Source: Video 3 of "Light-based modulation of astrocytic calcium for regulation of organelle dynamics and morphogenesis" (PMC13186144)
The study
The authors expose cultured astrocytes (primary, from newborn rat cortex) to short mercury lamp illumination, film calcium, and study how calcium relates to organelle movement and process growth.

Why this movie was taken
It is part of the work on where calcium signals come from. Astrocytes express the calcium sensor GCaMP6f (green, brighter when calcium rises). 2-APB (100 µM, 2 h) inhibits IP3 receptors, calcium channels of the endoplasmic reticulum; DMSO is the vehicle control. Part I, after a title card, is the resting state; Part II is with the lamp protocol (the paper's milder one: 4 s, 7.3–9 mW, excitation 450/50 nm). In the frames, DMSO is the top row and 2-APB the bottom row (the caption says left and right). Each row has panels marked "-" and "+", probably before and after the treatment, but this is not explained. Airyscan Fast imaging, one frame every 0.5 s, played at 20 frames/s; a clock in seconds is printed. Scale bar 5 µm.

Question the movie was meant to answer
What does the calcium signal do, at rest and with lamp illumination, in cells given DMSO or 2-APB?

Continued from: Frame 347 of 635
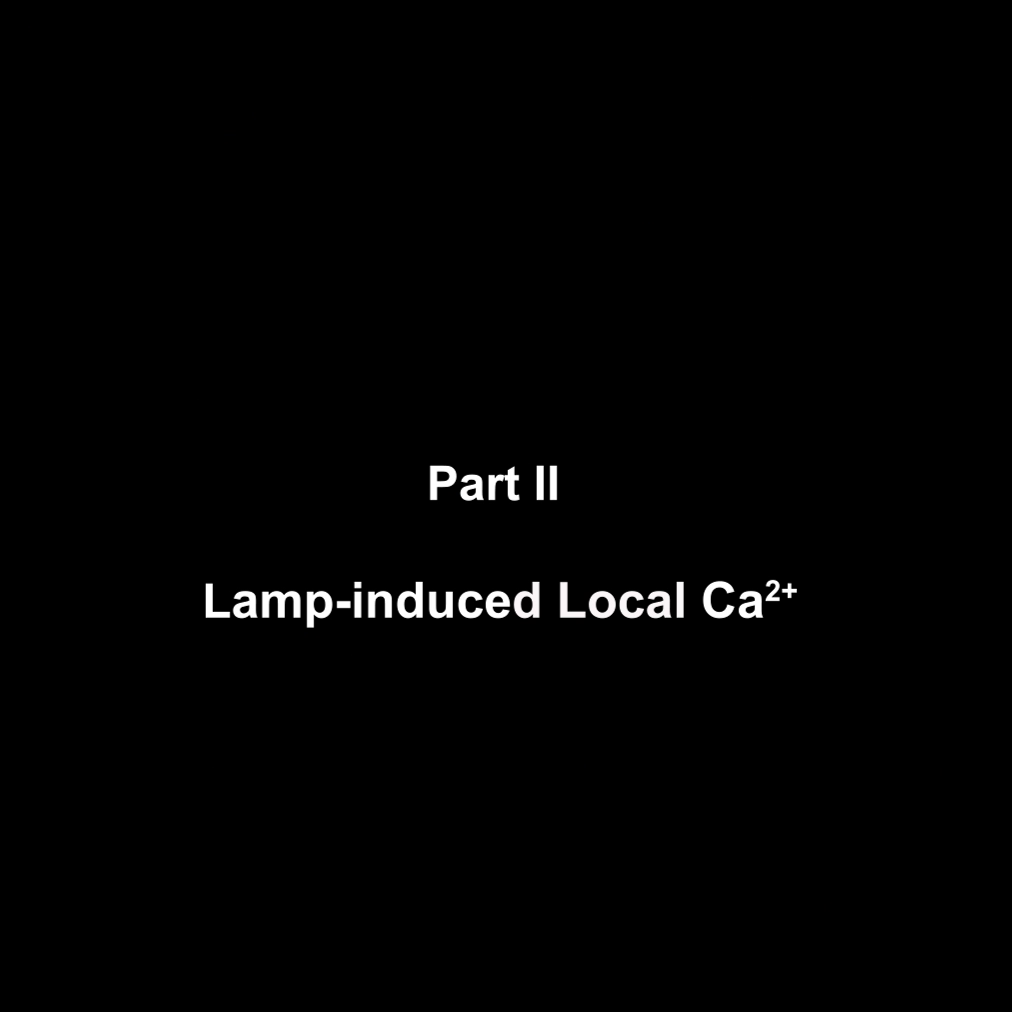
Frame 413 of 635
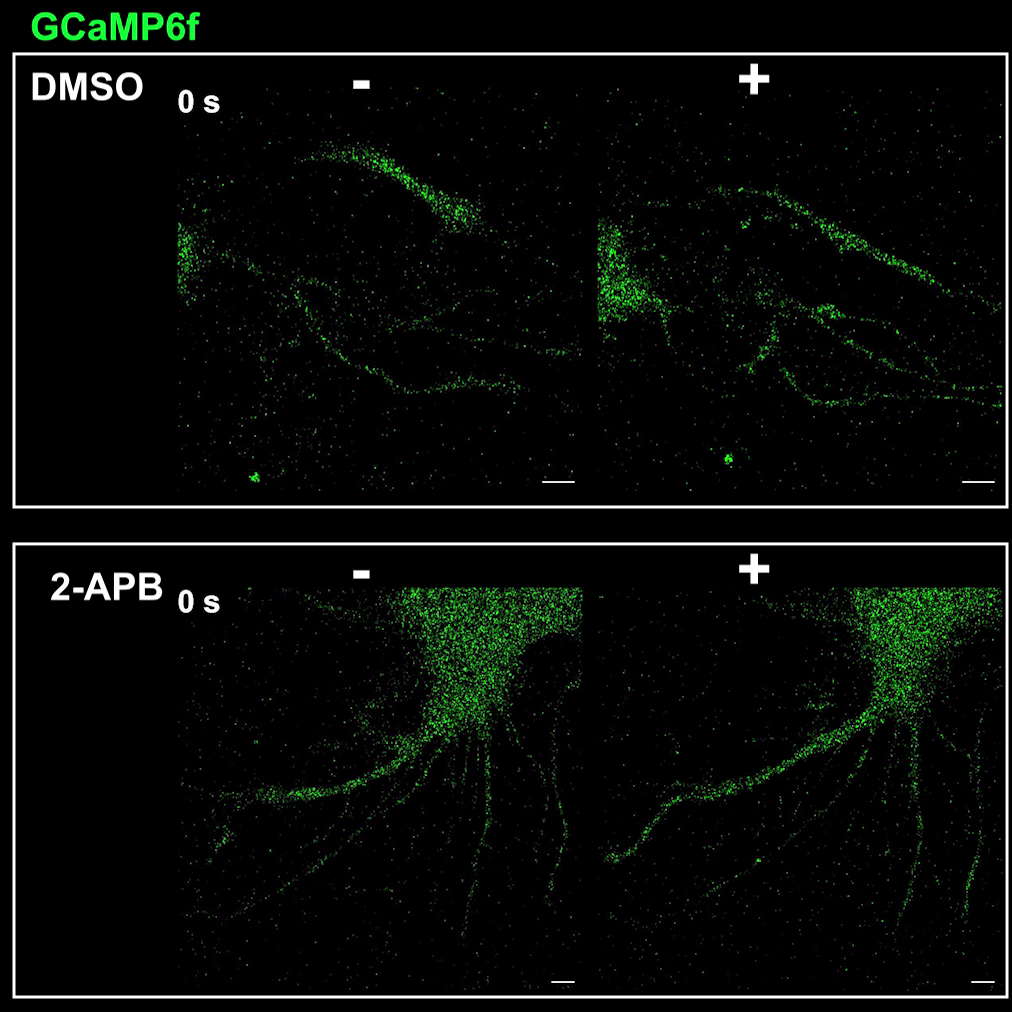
The astrocytes start the lamp recording with cytosolic calcium near its resting floor. GCaMP6f is dim and evenly grainy through the cell bodies and processes of all four panels, with no wave front and no bright patch filling a length of process. They appear to be the same cells as in the resting minute, so each can serve as its own baseline. The bright body in the 2-APB field was already bright at rest, even in "-", and is not a response to light.

Whether 0 s falls before or after the 4 s of illumination is not stated. If after, the light has left no large, sustained calcium rise in either condition, and any response must be delayed or local. A delay would be plausible if oxidants or IP3 have to build up before channels open. A tiny bright point on a fine process in 2-APB "+" sits where a similar point persisted through the resting minute, so it is probably aggregated sensor rather than a puff.

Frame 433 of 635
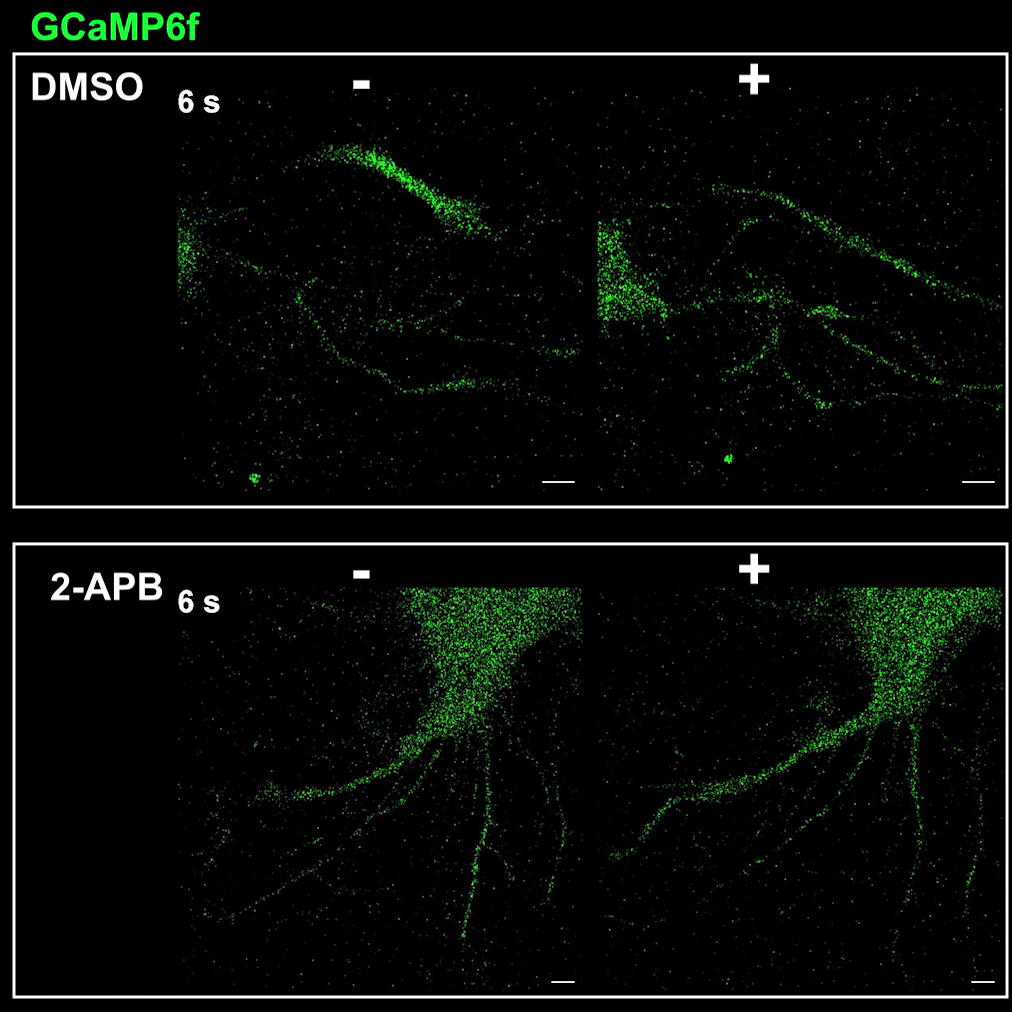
The astrocytes now produce brief, local calcium rises with the lamp protocol, in three of the four panels. In DMSO "-", the thick upper process brightens along its shaft at 1 s, dims by 3 s and rises again by 6 s. In DMSO "+", a small swelling on a fine process lights up at 4-5 s and is nearly back to baseline at 6 s, while its neighbours stay dim. In 2-APB "-", a short branch far out beside the main process lights at 2-3 s, and the outer half of the straight central process brightens two- to fourfold from 3 s and is still bright at 6 s, without the cell body joining in.

Such confinement suggests that small groups of channels open while pumps and buffers stop the spread. In 2-APB "+" no comparable rise appears, and its pinpoint merely flickers in place, as an aggregate would. This fits release through IP3 receptors, although blocked membrane entry would look the same and 6 s is short for events this sparse.

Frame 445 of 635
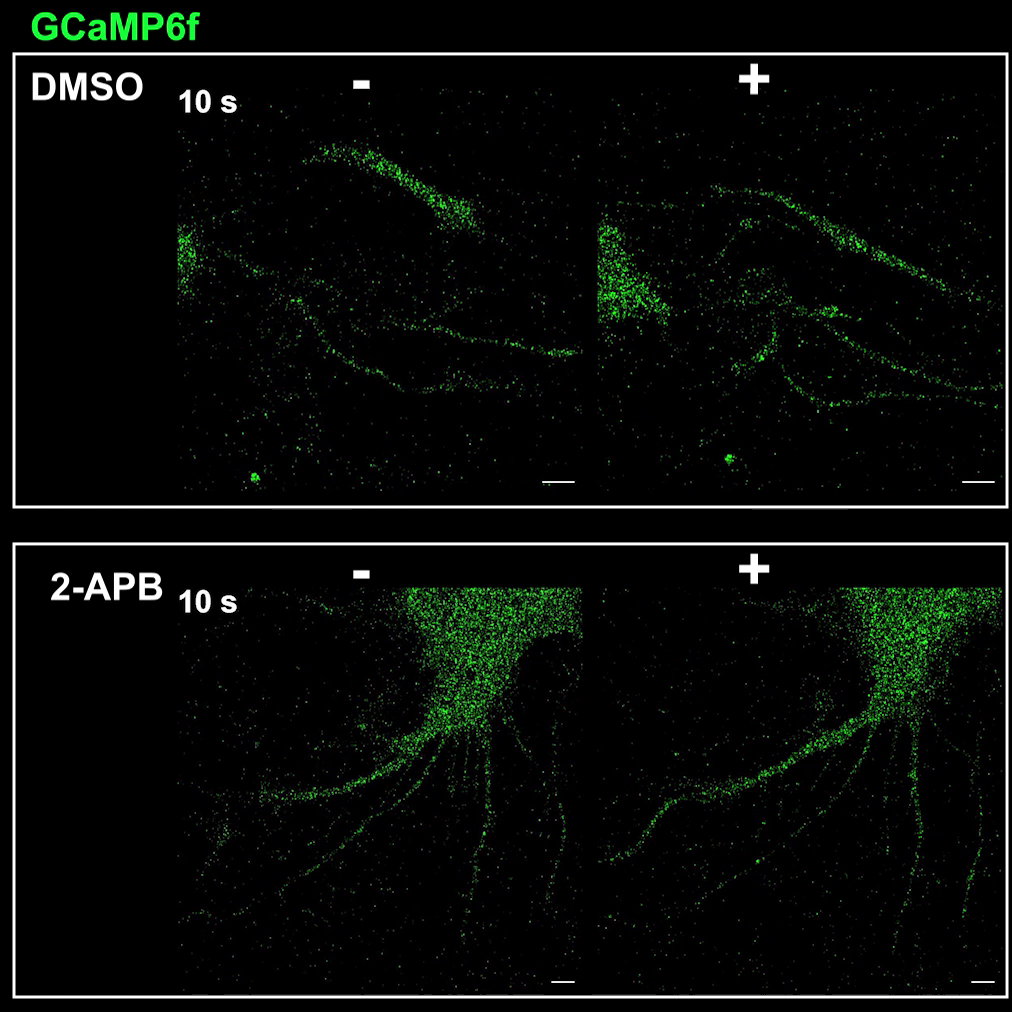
The astrocytes clear the earlier calcium rises within seconds, while new short ones begin elsewhere. In DMSO "-", the thick upper process holds its second rise to about 7 s and has dimmed by 8 s. In 2-APB "-", the slender central process keeps more than twice its baseline signal until about 7 s and loses most of it by 8-9 s. Pumping and diffusion into neighbouring cytosol probably end each event once the channels close.

In DMSO "+", the bend of a lower fine process lights up at 8 s and fades within about a second, a different site from the earlier swelling. In DMSO "-", the lower limb of the forked fine process doubles or more along about 25 µm at 10-11 s, but its decay is not yet seen. Scattered sites that fire separately suggest independent channel clusters rather than one spreading wave.

In 2-APB "+", processes and body stay steady apart from the persistent pinpoint. Ten quiet seconds strengthen the case that 2-APB blocks the response, without identifying which channel it acts on.

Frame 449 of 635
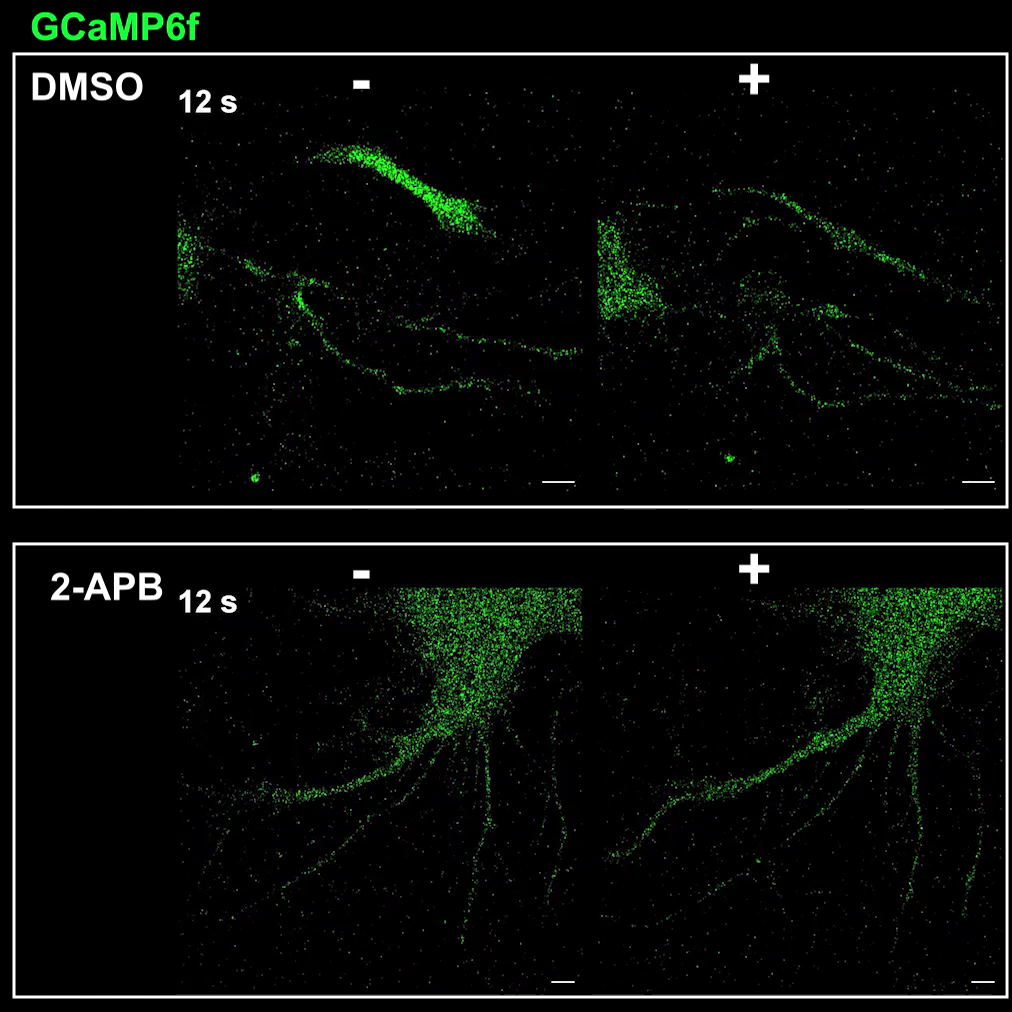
The DMSO "-" astrocyte produces its strongest calcium rise so far. The thick upper process is still near baseline at 11 s, then brightens along its whole visible shaft, roughly 30 µm, by 12 s. The bend of the lower fine process and its shaft brighten more weakly at the same time. The edge of the cell body and the compact spot do not, which argues against a general change in imaging.

This is the third rise in the thick process, after those near 1 and 6 s. Repeats about 5–6 s apart would suit IP3 receptors that open, inactivate and recover while SERCA refills the store, though three rises barely establish a rhythm. The fast filling of the shaft suggests many sites recruited together, by regenerative release or by entry across the membrane.

2-APB "+" stays quiet, but DMSO "+" is also nearly quiet here. Activity may therefore differ between "-" and "+" without the drug, which weakens the earlier case for block.

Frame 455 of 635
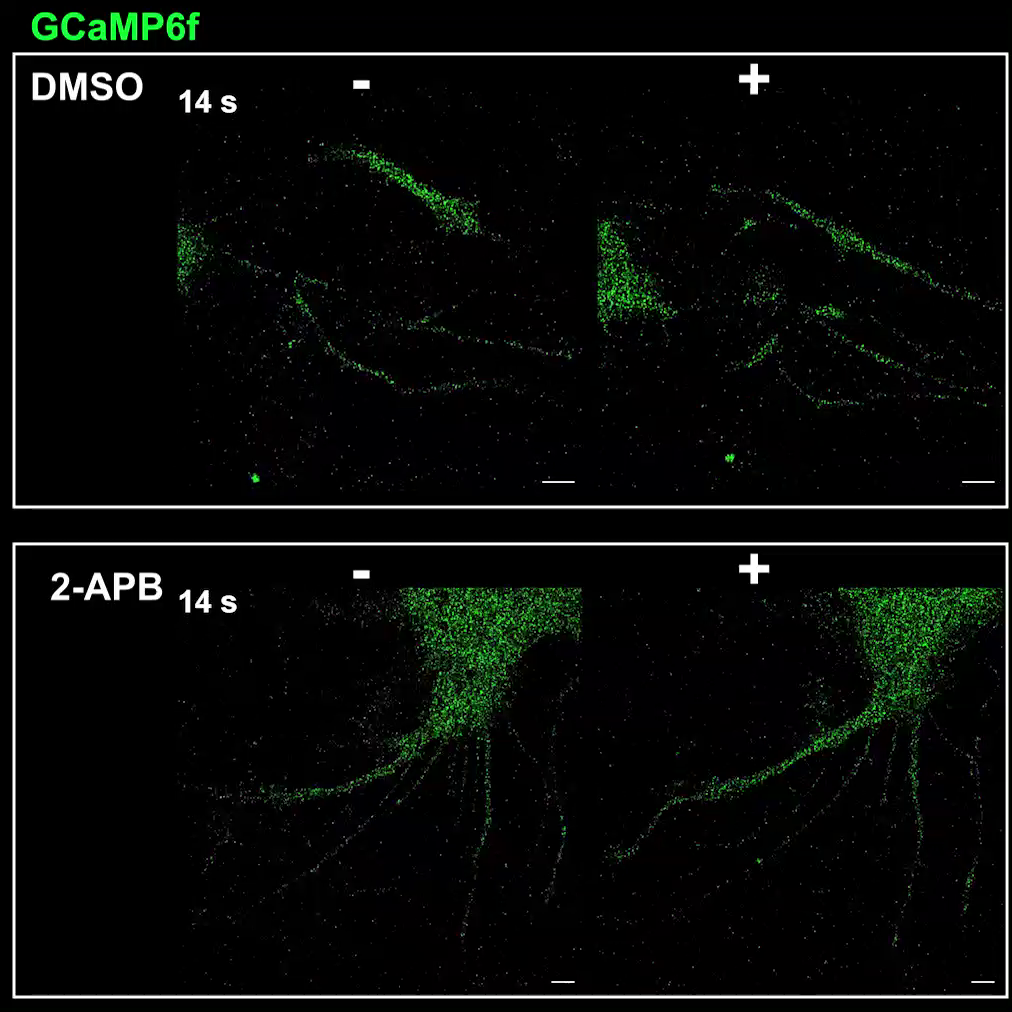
The DMSO "-" astrocyte is now clearing its largest calcium rise while a second process fires on its own. Over about 2 s the thick upper process dims along its whole length together, still a little grainy at 14 s, as expected if channels have closed and SERCA and plasma membrane pumps lower calcium all along the shaft. GCaMP6f's own slow calcium release stretches this decay somewhat.

During that decline, roughly 15 µm of the lower fine process lights up at 13 s, up to fourfold, and is nearly dark by 14 s. Most of that stretch was close to baseline just before, and the bend that brightened at 12 s had already partly faded, so this looks more like a separate cluster opening than a wave arriving from the bend. The faster decay probably reflects the thin process's high membrane-to-volume ratio.

DMSO "+" shows only slight brightening of a swelling and a short branch, near noise. 2-APB "+" stays steady; its pinpoint on a fine process persists from 12 to 14 s, more like aggregate than a puff.

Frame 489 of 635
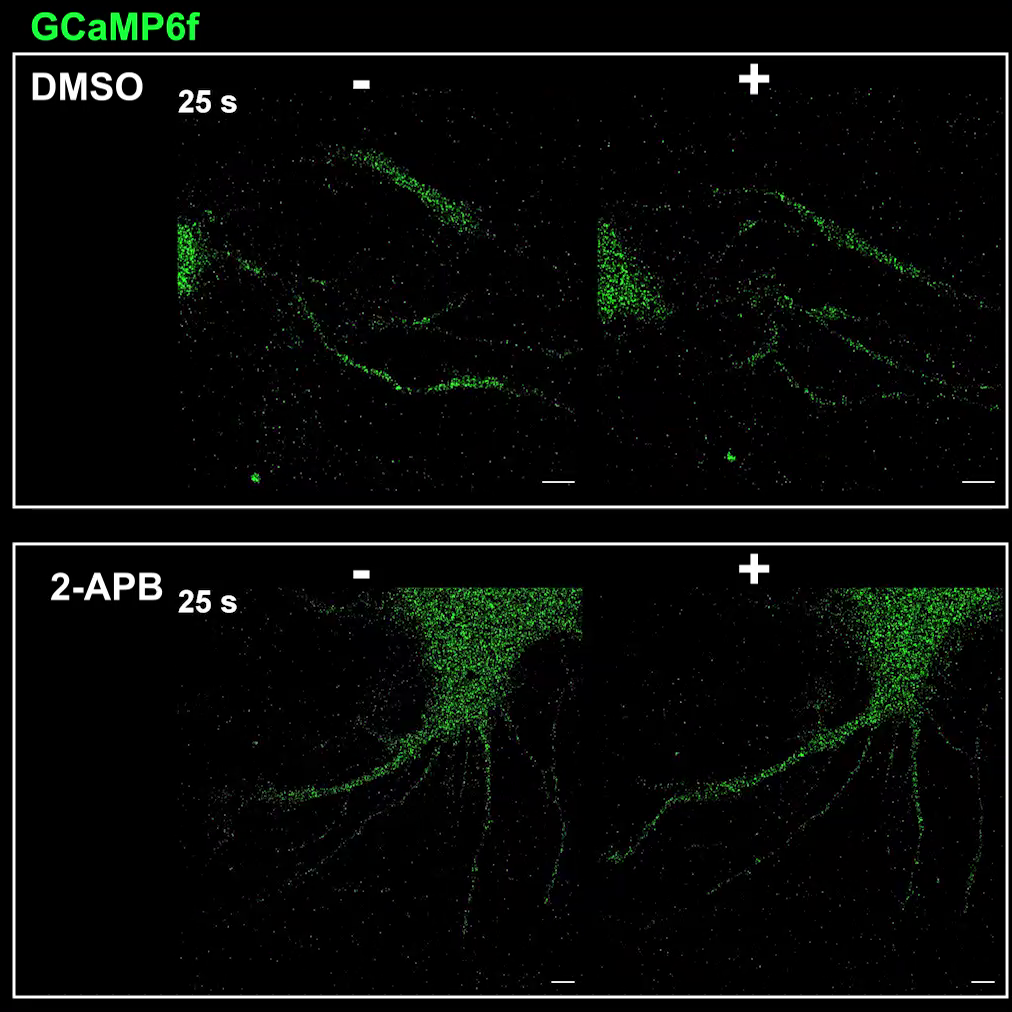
The DMSO "-" astrocyte now sends calcium along almost the whole lower fine process toward its body. The process is near baseline at 21 s. Its swollen far stretch lights first, four- to fivefold at 22 s, the part up to the bend follows within a second, and nearly 40 µm is bright at 23 s. By 25 s the part near the bend has faded while the far stretch stays bright, and the cell-body edge, about 60 µm from the first site, is starting to rise. That would be a wave of roughly 20 µm/s, carried by release sites that recruit one another, probably through calcium-induced release. A separate release in the body remains possible, because the link between bend and body brightens only weakly.

The thick upper process shows no comparable rise, so the earlier hint of a 5-6 s rhythm does not hold.

Elsewhere, the lower limb of the DMSO "-" forked process brightens along its length at 18-19 s. The central process in 2-APB "-" fires at 16 s, again at 18 s, and clears by 20 s. The far end of a DMSO "+" process lights up at 21 s and is nearly dark by 23 s. 2-APB "+" stays quiet. With DMSO "+" still responsive, block by 2-APB becomes more plausible, but whether it stops release or entry remains open.

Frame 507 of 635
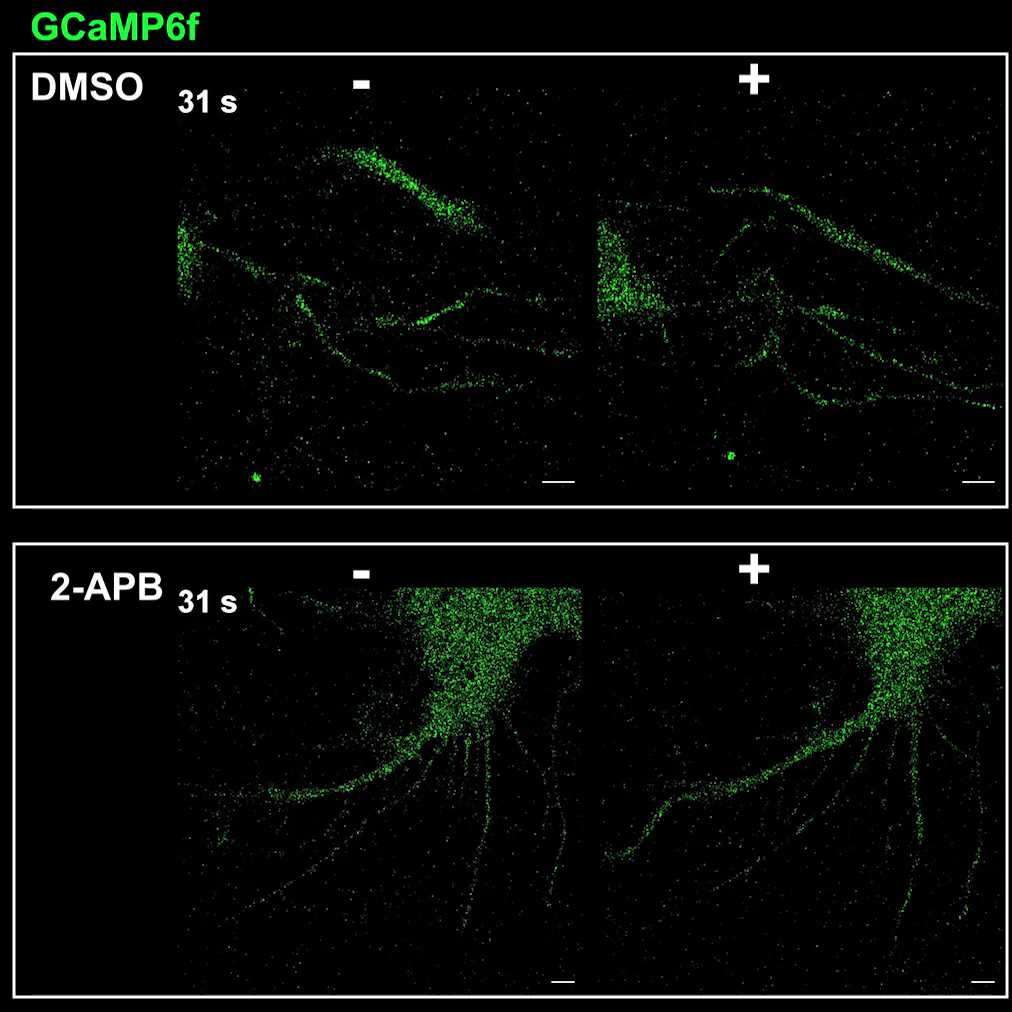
The DMSO "-" astrocyte clears its long calcium rise, then fires at new sites. The lower fine process is close to baseline by 27 s, while the cell-body edge peaks at about twice its baseline at 26 s, when the process is already fading, and is mostly clear by 29 s. A peak in the body after the process fits arrival from the process, and the slower clearance fits the body's lower membrane-to-volume ratio.

At 31 s, roughly 10 µm of the middle fine process lights up, having been faint at 30 s, and the thick upper process brightens along much of its shaft. The bend of the lower process rises weakly too, but the body edge does not clearly join. Near-synchronous firing in separate processes, as at 12 s, hints at a shared trigger, such as a cell-wide IP3 increase or an extracellular signal, although coincidence is possible.

DMSO "+" brightens weakly over a few micrometres of its lower process at 29-30 s. In 2-APB "-", about 8 µm of a slender process close to the body flashes fourfold at 30 s and is gone within a second. 2-APB "+" stays quiet.

